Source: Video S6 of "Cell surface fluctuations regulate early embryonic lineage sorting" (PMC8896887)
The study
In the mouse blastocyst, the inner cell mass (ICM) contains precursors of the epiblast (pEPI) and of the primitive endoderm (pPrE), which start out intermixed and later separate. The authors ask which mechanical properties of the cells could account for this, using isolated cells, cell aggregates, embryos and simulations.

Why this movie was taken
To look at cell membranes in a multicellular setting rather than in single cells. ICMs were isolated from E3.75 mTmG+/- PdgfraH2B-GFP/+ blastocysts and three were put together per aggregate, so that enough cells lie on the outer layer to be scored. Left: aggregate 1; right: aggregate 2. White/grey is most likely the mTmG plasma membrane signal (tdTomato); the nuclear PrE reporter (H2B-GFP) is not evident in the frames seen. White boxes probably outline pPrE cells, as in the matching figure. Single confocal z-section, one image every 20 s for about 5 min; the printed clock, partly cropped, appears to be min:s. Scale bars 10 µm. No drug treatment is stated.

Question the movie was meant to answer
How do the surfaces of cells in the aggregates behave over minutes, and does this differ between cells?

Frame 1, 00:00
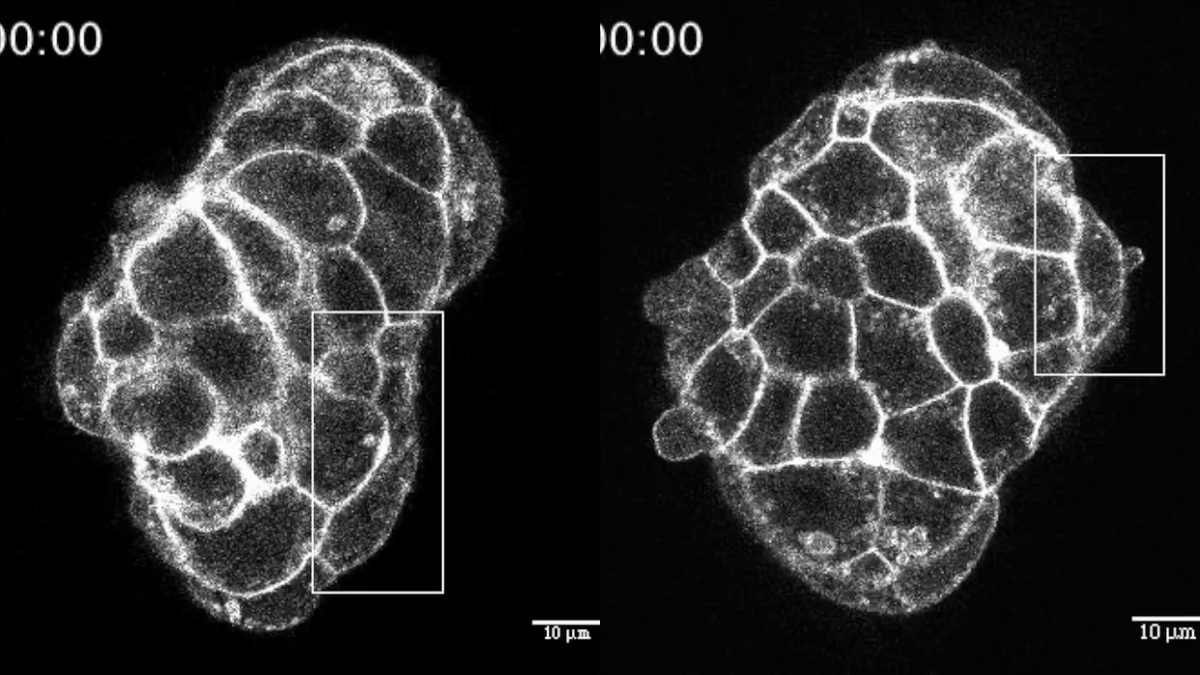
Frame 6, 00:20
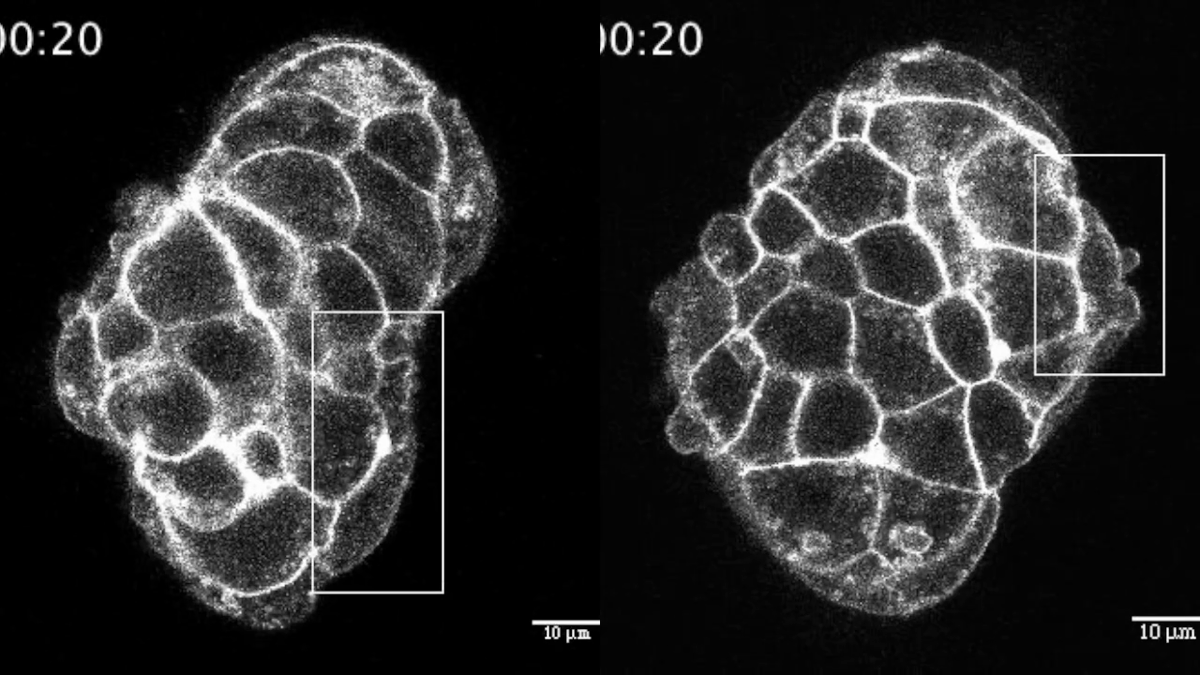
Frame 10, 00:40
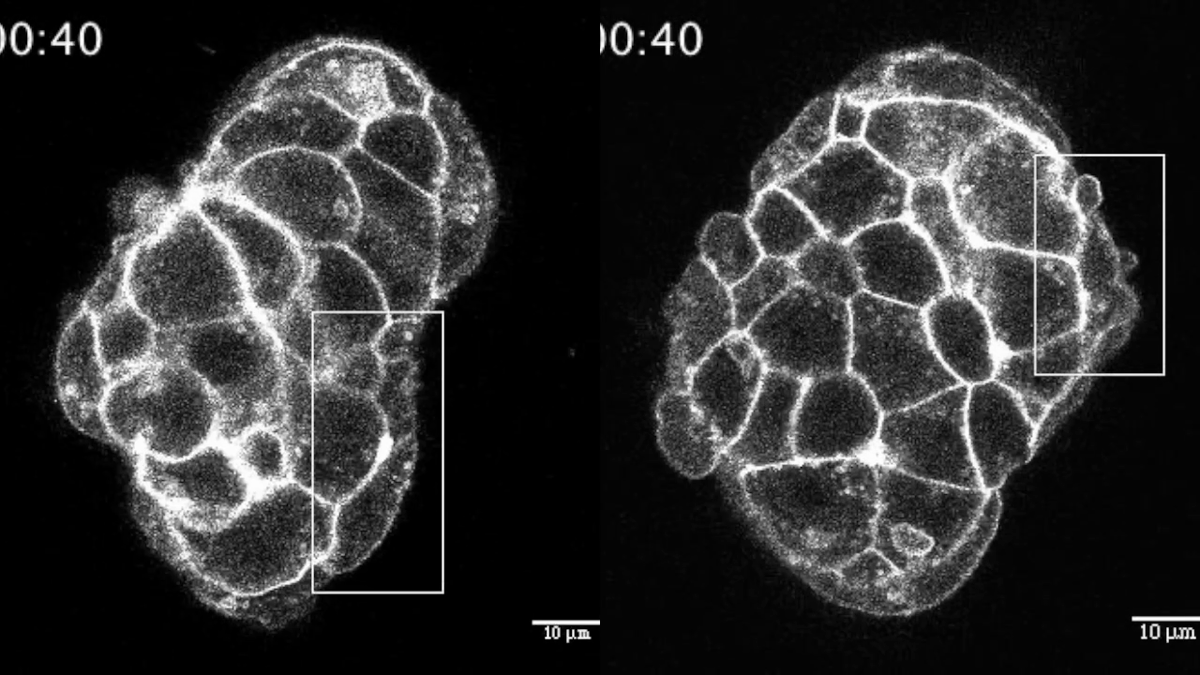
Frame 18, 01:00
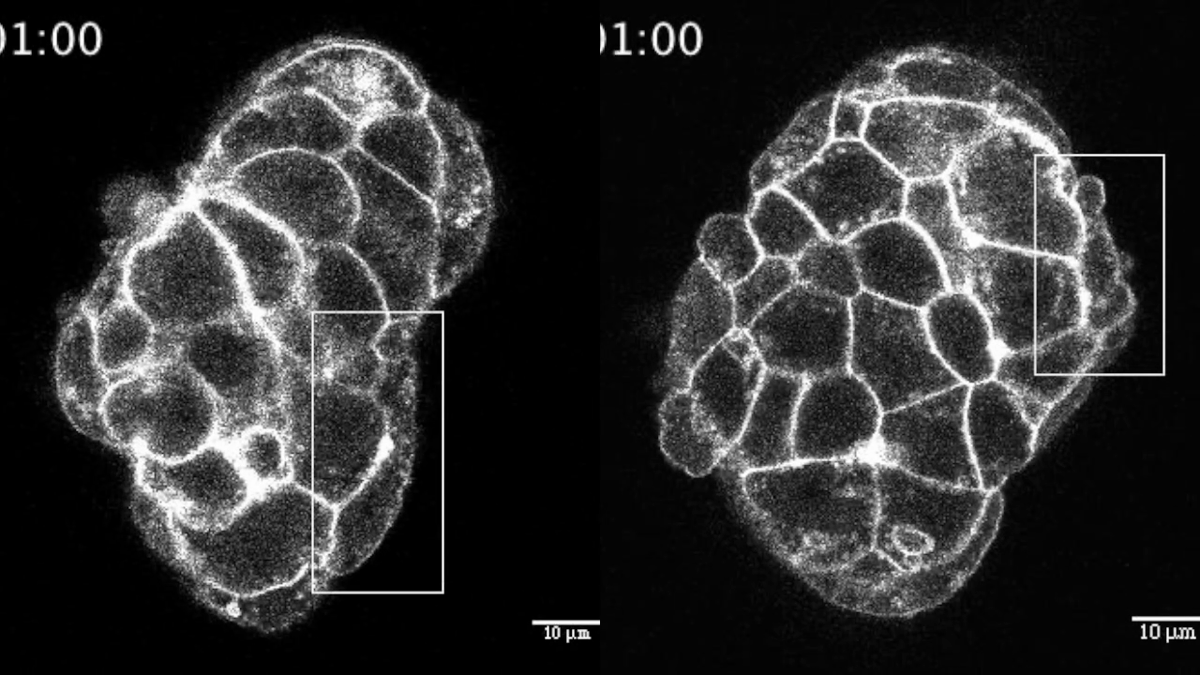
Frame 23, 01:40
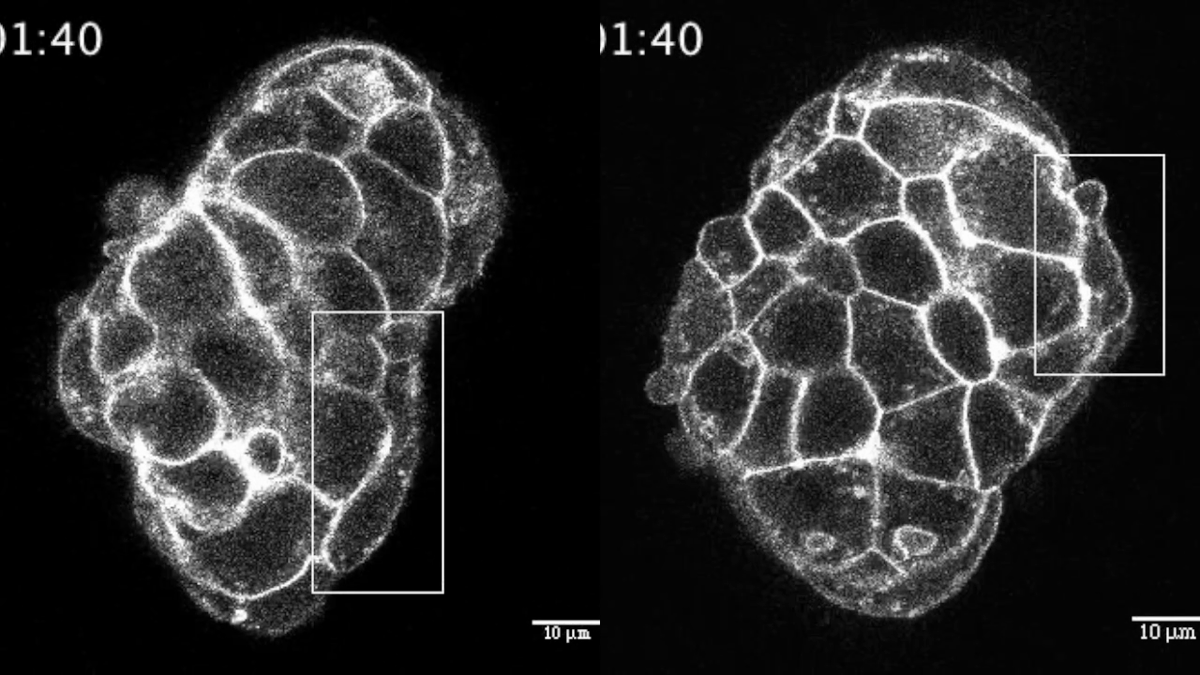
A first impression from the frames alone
One rim stretch swells and retracts repeatedly, with the active site apparently shifting along it. Frames: a large lobe at 00:40 is gone by 01:40. Small blebs follow at 01:40-02:00, a finger-like bleb at 02:40, two abutting lobes at 03:00-03:20, an angular remnant at 03:40, and a new lobe at 04:20-04:40. Much of the rest of the rim stays smooth. Established: bleb necks can tear neighbouring membrane-cortex links, so blebbing can travel around a cell (circus movement). Inference: this may be a persistently weak cortical domain, or blebbing that nucleates its successor next to the old site, rather than random blebbing. A travelling zone could let an outer cell probe neighbours in sequence. The 20 s interval and single plane cannot separate travelling from independent events, and more than one cell may contribute.

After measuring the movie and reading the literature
Two neighbouring embryo cells bleb repeatedly, without travelling
On one side of a clump of mouse embryo cells, probably two neighbouring outer cells keep pushing out and pulling back membrane bubbles; no travel along the edge could be measured in the few events available, and the paper's own figure already boxes these cells as typical strongly bubbling cells.

The reader saw a stretch of the outer rim of aggregate 2 swell and retract repeatedly, and wondered whether the active site travels, as in circus movement, or marks a lasting weak patch of cortex. What this movie cannot settle comes first: it is one plane at 20 s intervals, without lineage, cortex or mosaic label, so cell ownership and cause are untested.

The blebbing is real. The movie holds fifteen time points. Lobes 2 to 4.6 um high come and go within tens of seconds, well above slow drift. There are 16 growth onsets in 280 s, or 11 with a stricter mask. The reader's sequence is correct, with one addition: a lobe is already present at time zero. Activity is concentrated: 71% of large rim movements lie in a sixth of the rim, and 19% at the boxed cell opposite.

The travelling is not supported. Directed movement gave p=0.33, while the same test found a synthetic wave. New growth was no nearer to recent retraction or recent onsets than in shuffled order. Eight successive onsets on the lower part step back and forth, three up and four down. A fixed weak patch is not supported either: re-use of sites, 5 of 7, matches random placement on the cell's free face (p=0.97). These are small samples, and weak coupling would be missed. The alternation itself, 7 of 7 steps, has about a 7% chance in random order and was noticed afterwards. It is the most novel reading left, and I give it little weight.

In four single-cell movies, blebs were frequent in a pPrE cell, in FGF-treated pEPI and pPrE cells, and almost absent in one untreated pEPI cell, without direction where measurable.

Figure 3D settles where the activity comes from, as far as it can be known. The authors draw a white box, missing from the movie, over this same stretch. It contains GFP-positive nuclei, and the legend calls the cells typical pPrE cells with a high degree of fluctuation. By eye, two nuclei match the granular upper and angular lower cell. The bleb at 100 to 140 s is continuous with the upper cell and bordered from the lower one, so the apparent jump there most likely passes between cells. Figure 7 shows only interior cell shapes. The paper's speculated cause, patchy ERM and uneven cortex, was not imaged here.

This is an accurate sighting of something the source paper reports, with a travelling reading that the measurements do not support.

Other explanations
1) A fixed weak patch within one cell: about 10%. For: s about 5-14 um is used through the movie; S2 onsets lean towards clustering against uniform angles (p=0.06, n=11). Against: in the lower cell, re-use within 3 um is 5 of 7 onsets, no more than uniform placement on its free face (5.5 expected, p=0.97; stricter mask 5 of 6, p=0.54). S2 and S5 show no re-use beyond order-shuffled chance (p=0.36, 0.60).
2) Circus movement, or a bleb seeding its neighbour: about 5%. For: one pair, the finger at 160 s then an abutting lobe at 180 s. Against: null asymmetry; distances no shorter than shuffled; steps alternate in sign 7 of 7 (6 of 6 with the stricter mask), opposite to steady travel.
3) Blebs moving through the focal plane: likely contributes to the timing. Several lobes appear or fade as blurred patches (100-140 s). Untestable in one plane.
4) Drift, splicing or display artefact: under 3%.
5) A dying or damaged cell: about 7%. Against: lobes retract, and similar retracting blebs occur on isolated cells. No death marker.

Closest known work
PMC8896887 (source, opened) is the nearest: same cells, same blebbing, a proposed patchy-attachment cause. Left over: only the order and re-use of sites, which tested null here.
PMC11906357 (opened by keyword): cites the source for PrE surface fluctuations and reports RAC1-dependent PrE migration; no bleb passage returned.
PMC4632591 (opened by keyword): bleb retraction over 1-2 min, after which blebbing can begin again; model, not embryo.
PMC3989058 (opened by keyword, review): bleb initiation, growth, retraction; no circus passage returned.
PMC5532237 (opened, no keyword match; abstract read): cell shape predicts bleb sites in Dictyostelium.
PMC6414319 (not opened; abstract): dynamic blebbing of human ES cells.
Circus movement was not found in print in these searches; it is known here only from memory.

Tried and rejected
Travel by space-time asymmetry with a synthetic-wave control: null. Seeding beside the last bleb, by growth-to-retraction and onset-to-onset distance: null. Fixed weak patch in the lower cell: re-use equals uniform placement on its face. Whole-rim clustering: real against uniform, absent against shuffled order. S3 outlines too poor to count. Aggregate 1 onsets (17) include rim drift and a concave notch near 340 deg, so not used. P-values treat thresholded onsets as independent, are not corrected for several tests, and onset counts depend on threshold (16 or 11).

